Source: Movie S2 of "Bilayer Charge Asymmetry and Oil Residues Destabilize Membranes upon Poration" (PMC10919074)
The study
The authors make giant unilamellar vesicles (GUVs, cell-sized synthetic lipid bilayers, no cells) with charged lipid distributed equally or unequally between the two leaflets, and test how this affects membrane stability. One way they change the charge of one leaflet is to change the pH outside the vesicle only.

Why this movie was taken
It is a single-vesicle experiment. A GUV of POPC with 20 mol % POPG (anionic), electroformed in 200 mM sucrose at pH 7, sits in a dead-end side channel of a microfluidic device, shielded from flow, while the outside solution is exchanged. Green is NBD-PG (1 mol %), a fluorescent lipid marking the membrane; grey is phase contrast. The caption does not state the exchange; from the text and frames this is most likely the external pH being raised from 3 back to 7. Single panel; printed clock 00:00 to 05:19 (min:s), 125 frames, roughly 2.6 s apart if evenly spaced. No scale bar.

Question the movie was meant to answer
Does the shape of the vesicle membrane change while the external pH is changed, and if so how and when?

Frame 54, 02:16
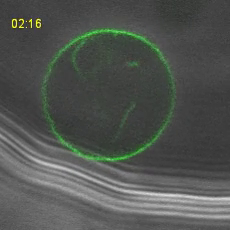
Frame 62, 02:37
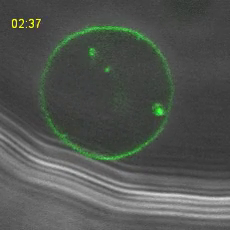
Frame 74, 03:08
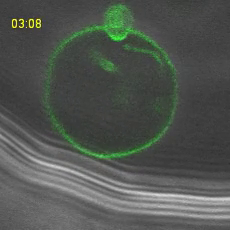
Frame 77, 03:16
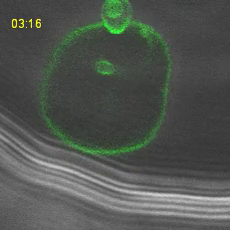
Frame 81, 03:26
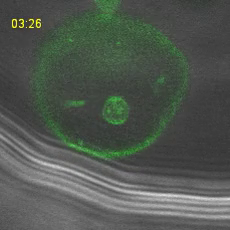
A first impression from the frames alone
One inner structure appears to pass from spot to rod to a hollow, wide tube with a tail. Seen: a compact spot at 02:24-02:42 is followed in the same region by a thick blurred rod at 02:52-03:10, a closed outline with a dimmer interior at 03:16 and a pear with a tail at 03:18; earlier notes record two resolved walls at 03:21. Inference: if this is one object, it looks like a tube shortening and widening into a resolvable bud, a possible intermediate between a thin tube and flat membrane that differs from simple reeling-in. Water would have to enter it from outside through an open neck. A pre-existing wide tube turning into focus is a serious alternative, and identity between 02:42 and 02:52 is not certain.

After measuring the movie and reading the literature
Inner membrane piece turns thick, then visibly hollow
As the outside pH rises, one membrane piece inside one artificial vesicle goes from a bright thick rod to a hollow body with two visible walls, which may be a very thin tube swelling into a bud, but a wide tube drifting into the plane of focus is almost as likely.

First, what could not be tested: there is no z-stack, no dye outside and no pH record, and the one test of shortening and area that could be run went against the claim.

Inward tubes are held thin by spontaneous curvature, here made by protonating outer-leaflet PG at pH 3; return to pH 7 should remove that preference. Does a tube then reel in, or first widen?

What is seen is one piece in one vesicle. It is present in 17 of 17 frames from 64 to 80, as a thick rod and then, in frames 77-80, as a hollow body with two walls 1.25-1.9 µm apart in frame 79 and a ring of about 2.3 by 3.0 µm in frame 80. The vesicle wall stays sharp. Early tubes are thin: 18 of 277 bodies in frames 1-56 were broad, and on inspection they are tangles or overlaps, not smooth hollow bodies. At 65-66 a thick head sits on a thin tail.

Two points in the first reader's chain fail. Identity before frame 64 is not secure, since separate spots meet at 62-63. The piece does not shorten: it is longest, 42 px, at frame 79.

How it widened is less clear. One measure rises steadily, 6.5 to 9.5 px over frames 68-76. Two others are flat over 67-76 and jump at 77, and membrane in the section rises more than threefold from 76 to 79. In those same frames the wall dims, the outline deforms and a second round body, faint since about frame 56, comes into focus beside the ring. A shift of plane is therefore a strong rival. I put real widening from a thin tube at about 50% and a wide tube moving into view at about 38%. Area conservation, inflow, open neck and pH as the cause are untested.

Movie S1 cannot test it. In the source paper Figure 6C pictures a bulbous inner tube and then a wide funnel on the way to pH 7, undiscussed in the passages read; Fig S9 shows only the chip. The nearest known result is PMC6081385: when PG asymmetry decays over a day, vesicles lose inward nanotubes or have resolvably thick ones; PMC8564416 says the same. What is left as new is a possible direct view of that step in a single piece within a minute. It is a new case of a known kind, of modest interest.

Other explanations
1. A wide tube/bud already formed turns or drifts into focus (about 38%, raised after). For: abrupt width jump at 76-77; simultaneous wall dimming, outline deformation and sharpening of the second round body at 77-80; more membrane in the section; width flat by two measures in 67-76. Against: the piece was bright and in or near focus at 68-76, one width measure rises steadily, and no smooth hollow body is in the plane in frames 1-56. A body formed out of plane after frame 56 would fit both, and would only hide the widening.
2. Different objects in one region (about 7% for 64-80; open for 57-63). Against: present in 17 of 17 frames, steps mostly <=13 px.
3. Tangle or coil of thin tubes (about 4%). For: such tangles reach 10-14 px in frames 4-44. Against: two smooth walls and dim core at 78-80.
4. Blur or saturation (about 1%). Against: GUV wall 4.5-6 px; piece peaks near 107 of 255.

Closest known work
Nearest, opened: PMC6081385. Inward nanotubes in DOPC/DOPG 8:2 GUVs, below resolution and open to outside solution; after 26 h, when PG asymmetry has relaxed, vesicles are tube-free or have 'much thicker (optically resolvable)' tubes. Same: losing PG asymmetry goes with thicker inward tubes. Differs: populations compared over hours, no one structure followed, no pH.
PMC8564416 (opened): as DOPG asymmetry decays overnight, nanotubes 'mostly disappeared or widened to optically resolvable diameters'. Same outcome, no dynamics.
PMC6465328 (opened): tube and bead size follow inverse spontaneous curvature.
PMC10859933 (opened): osmotic micrometre inward buds that occasionally widen and give area back.
PMC6096984 (abstract only): reversible light-driven budding.
Left as new: only the possible direct view of the thick-to-hollow step in one piece within about 40 s of a pH return.

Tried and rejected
First submission put real widening at 65% on the FWHM series; a check added inscribed width, moment width, length and in-section membrane, most of which went against smooth widening, so it is lowered to 50%. Shortening: rejected for this piece. Ring becoming the round body of frames 81-89: rejected, both present at 79-80. Area conservation from total green: not usable, outline and en-face membrane dominate. FWHM from moment axes at 77, 78, 80 is unreliable, replaced by hand-placed profiles. Automated ridge widths of 11-13 px at low intensity are rim or out-of-focus patches. A check also gives 4-8 px for the central piece at 66-68 and 5.5-7.2 at 77, 78, 80, where it follows a tail or a single wall. The first report's area estimate assumed a thin radius and is not evidence.

